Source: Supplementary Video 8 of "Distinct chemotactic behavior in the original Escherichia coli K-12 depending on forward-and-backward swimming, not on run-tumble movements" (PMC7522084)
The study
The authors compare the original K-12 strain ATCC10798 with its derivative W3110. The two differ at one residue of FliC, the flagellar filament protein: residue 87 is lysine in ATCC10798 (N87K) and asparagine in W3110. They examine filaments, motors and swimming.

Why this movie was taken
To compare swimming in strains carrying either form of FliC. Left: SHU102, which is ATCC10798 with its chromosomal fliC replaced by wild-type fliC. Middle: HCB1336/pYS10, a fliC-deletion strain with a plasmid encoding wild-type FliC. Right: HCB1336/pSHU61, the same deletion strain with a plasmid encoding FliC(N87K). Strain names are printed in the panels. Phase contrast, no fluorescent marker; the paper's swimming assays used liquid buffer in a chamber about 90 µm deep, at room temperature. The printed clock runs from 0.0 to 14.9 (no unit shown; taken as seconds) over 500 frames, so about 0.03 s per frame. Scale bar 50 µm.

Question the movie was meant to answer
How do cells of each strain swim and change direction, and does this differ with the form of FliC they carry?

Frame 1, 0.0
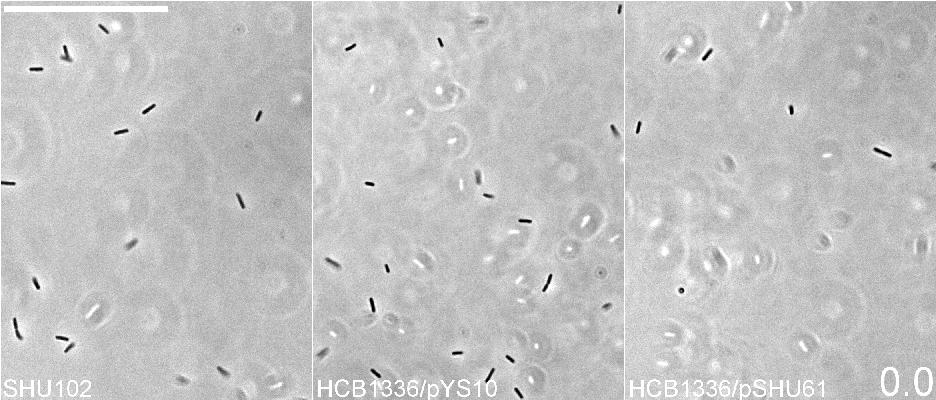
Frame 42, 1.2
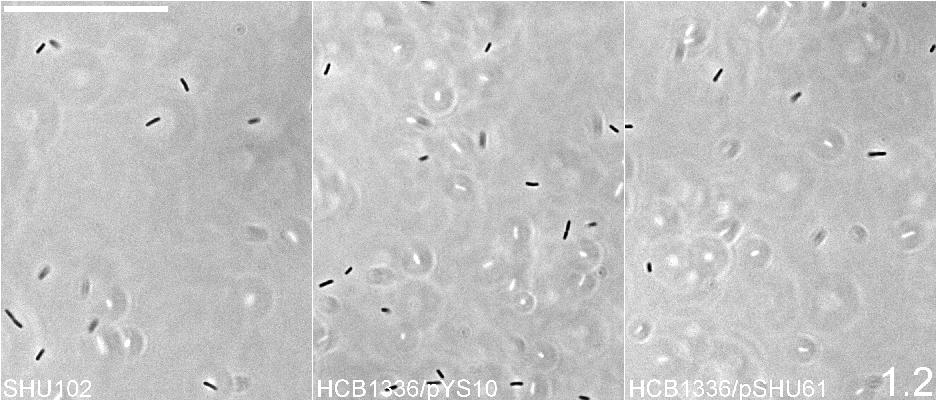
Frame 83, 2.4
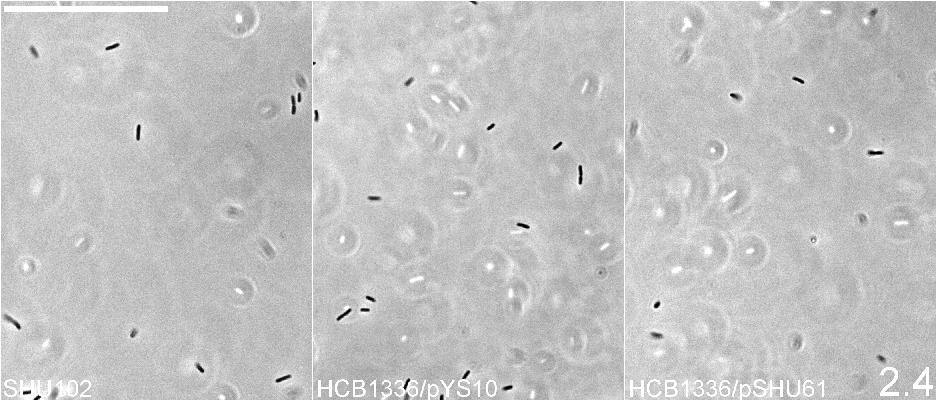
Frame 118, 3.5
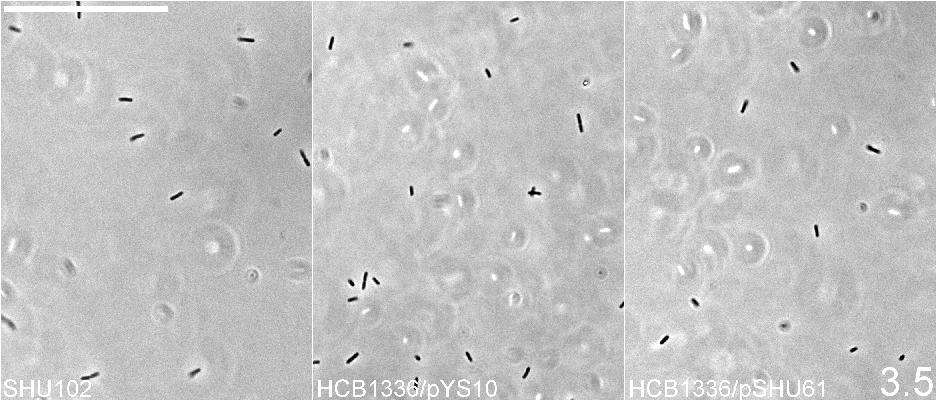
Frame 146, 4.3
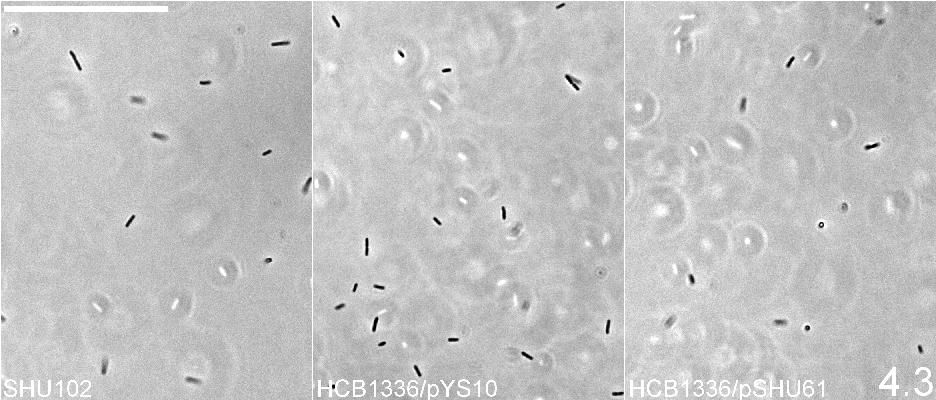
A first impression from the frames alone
A paired wild-type FliC cell seems to make one uninterrupted 11 s run on a wide counterclockwise arc. Linking sheet frames about 0.4 s apart, the same long cell appears to run from clock 0.0 to about 11.1 without a visible stop or sharp turn. It covers roughly 160 µm at about 14-15 µm/s while its heading turns counterclockwise by roughly 160-170°, so the radius is roughly 55 µm. Single cells turn about 100° within about 12-16 µm, a radius of only 7-9 µm. The notes called this cell almost straight; it seems to curve in the common sense, far more gently. Known wall-drag models predict weaker curvature for longer bodies, and an 11 s run is long beside typical E. coli runs of about a second. Suppressed tumbling near glass, or many flagella on a dividing cell outvoting single motor switches, are guesses.

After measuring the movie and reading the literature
Paired cell's long smooth arc is ordinary
A long, probably dividing E. coli cell really does swim for 11 seconds without an evident tumble along a wide, gentle arc, but two shorter cells in the same panel run for a similar time and several short cells curve as gently, so nothing here ties the behaviour to its length.

What cannot be tested comes first: the movie gives neither height above glass nor flagella, and holds only four pYS10 cells over 5.5 µm. Cause is therefore untested.

The observation stands. I tracked the paired cell in every frame from 1 until it leaves at the left edge near frame 369. It keeps its length, covers about 165 µm at a median 14.8 µm/s, and turns about 179 deg counterclockwise, a mean radius of roughly 50 µm. At 4-5 s a blurred neighbour tumbles while the paired cell swims across it; the apparent speed dip is two outlines merging. No event appears at any of three detector settings. Movie start and panel edge cut the run, so 11 s is a minimum.

Its duration is not special to long cells. In the same panel a 4.4 µm cell runs about 11.2 s event-free at every setting, and a 3.1 µm cell 11.5 s, or 9.7 s when weak events count. At the other cells' pooled rate an event-free 10.8 s has about 49% chance, an upper guide because tracks break at tumbles and weak tumbles are missed.

Nor is length shown to set curvature. Across 37 tracks the rank correlation is zero, and 7 of 23 cells under 4 µm curve as gently or nearly so. Against this, 3 of the 4 longest cells do curve gently, so a modest length effect is not excluded. The first reader compared this cell with tight circlers only; the panel's radii have quartiles of 9 and 35 µm.

The best account, about 75%, is ordinary swimming beside glass: 34 of 37 tracks turn the same way, and earlier papers report surface circling and fewer tumbles there. Wall effect and low tumble bias of this culture cannot be separated. Outvoting by many flagella is unseen; the strain averages 3.2 flagella, and a published study finds only weak dependence on number. The nearest paper reports straighter swimming but more tumbling in lengthened cells, which fits a gentle arc and not a long run.

The source paper plots about the first five seconds of this arc without comment: Fig. 4f middle is this clip, rotated and cropped, and the track overlays its bottom arc. Fig. 1b shows similar smooth W3110 arcs. The paper does score pYS10 reorientations (n = 285) and a higher mean speed. Neither movie opened could test repetition. I score it a true but ordinary sighting.

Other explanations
(1) Longer body curves less near a wall: for, 3 of 4 cells over 5.5 µm; against, flat correlation in 37 tracks, median 0.078 per µm in 8 cells of 5 µm or more against 0.072 in 29 shorter ones, and many gently curving short cells. With 4 very long cells and height unknown this is weak evidence either way for this cell: about 15%. (2) Many flagella outvoting single switches: untested, no flagella visible. The strain averages only 3.2 flagella (Supplementary Table 1; this cell's number unknown), and PMC3917375 finds run/tumble only weakly dependent on flagellar number: about 5%. (3) Cell farther from glass: stays dark and sharp, slightly darker late; darkness does not track curvature (rho -0.20, p 0.24) but is a poor height gauge; not excluded. (4) Identity swap or missed strong tumble: excluded. (5) Wall suppression versus low tumble bias of the strain or culture: not separable; both belong to the ordinary account.

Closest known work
Nearest: PMC5435708 (opened): cephalexin-lengthened E. coli keep direction longer (1.2 s at normal size, 41.4 s at 10 µm) but spend more time tumbling, and run times fall to about 0.4 s above 20 µm. Same: longer cells swim straighter. Differs: drug-treated, homogeneous medium, wall curvature not its question. PMC5082759 (opened): tumbles suppressed near a surface in still fluid, 0.5 per s at zero shear; the rate here is lower. PMC13078776 (opened): surface-circle radius peaks at about 10 µm in 382 tracks; my pYS10 median is 14 µm, quartiles 9-35, so this cell is in the wide tail. PMC12442700 (opened): runs at a surface follow circles until the next tumble; very long cells excluded. PMC3917375 (opened): run/tumble only weakly dependent on flagellar number. PMC4438609 (abstract only): circle curvature depends on surface properties. Left as new: nothing established; only one example of a naturally long, undrugged cell on a wide arc.

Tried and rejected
Identity swap at the crossing (rejected). Hidden strong tumble (rejected). Length against signed and absolute curvature, event rate and longest run (no relation). Speed against curvature: rho -0.31, p 0.06, weak. Repeated frames: none. Stricter event thresholds: the paired cell stays clean, the 3.1 µm comparison cell gains two weak events at frames 41-57 and 381-397. W3110 and SHU102 movies unsuitable.

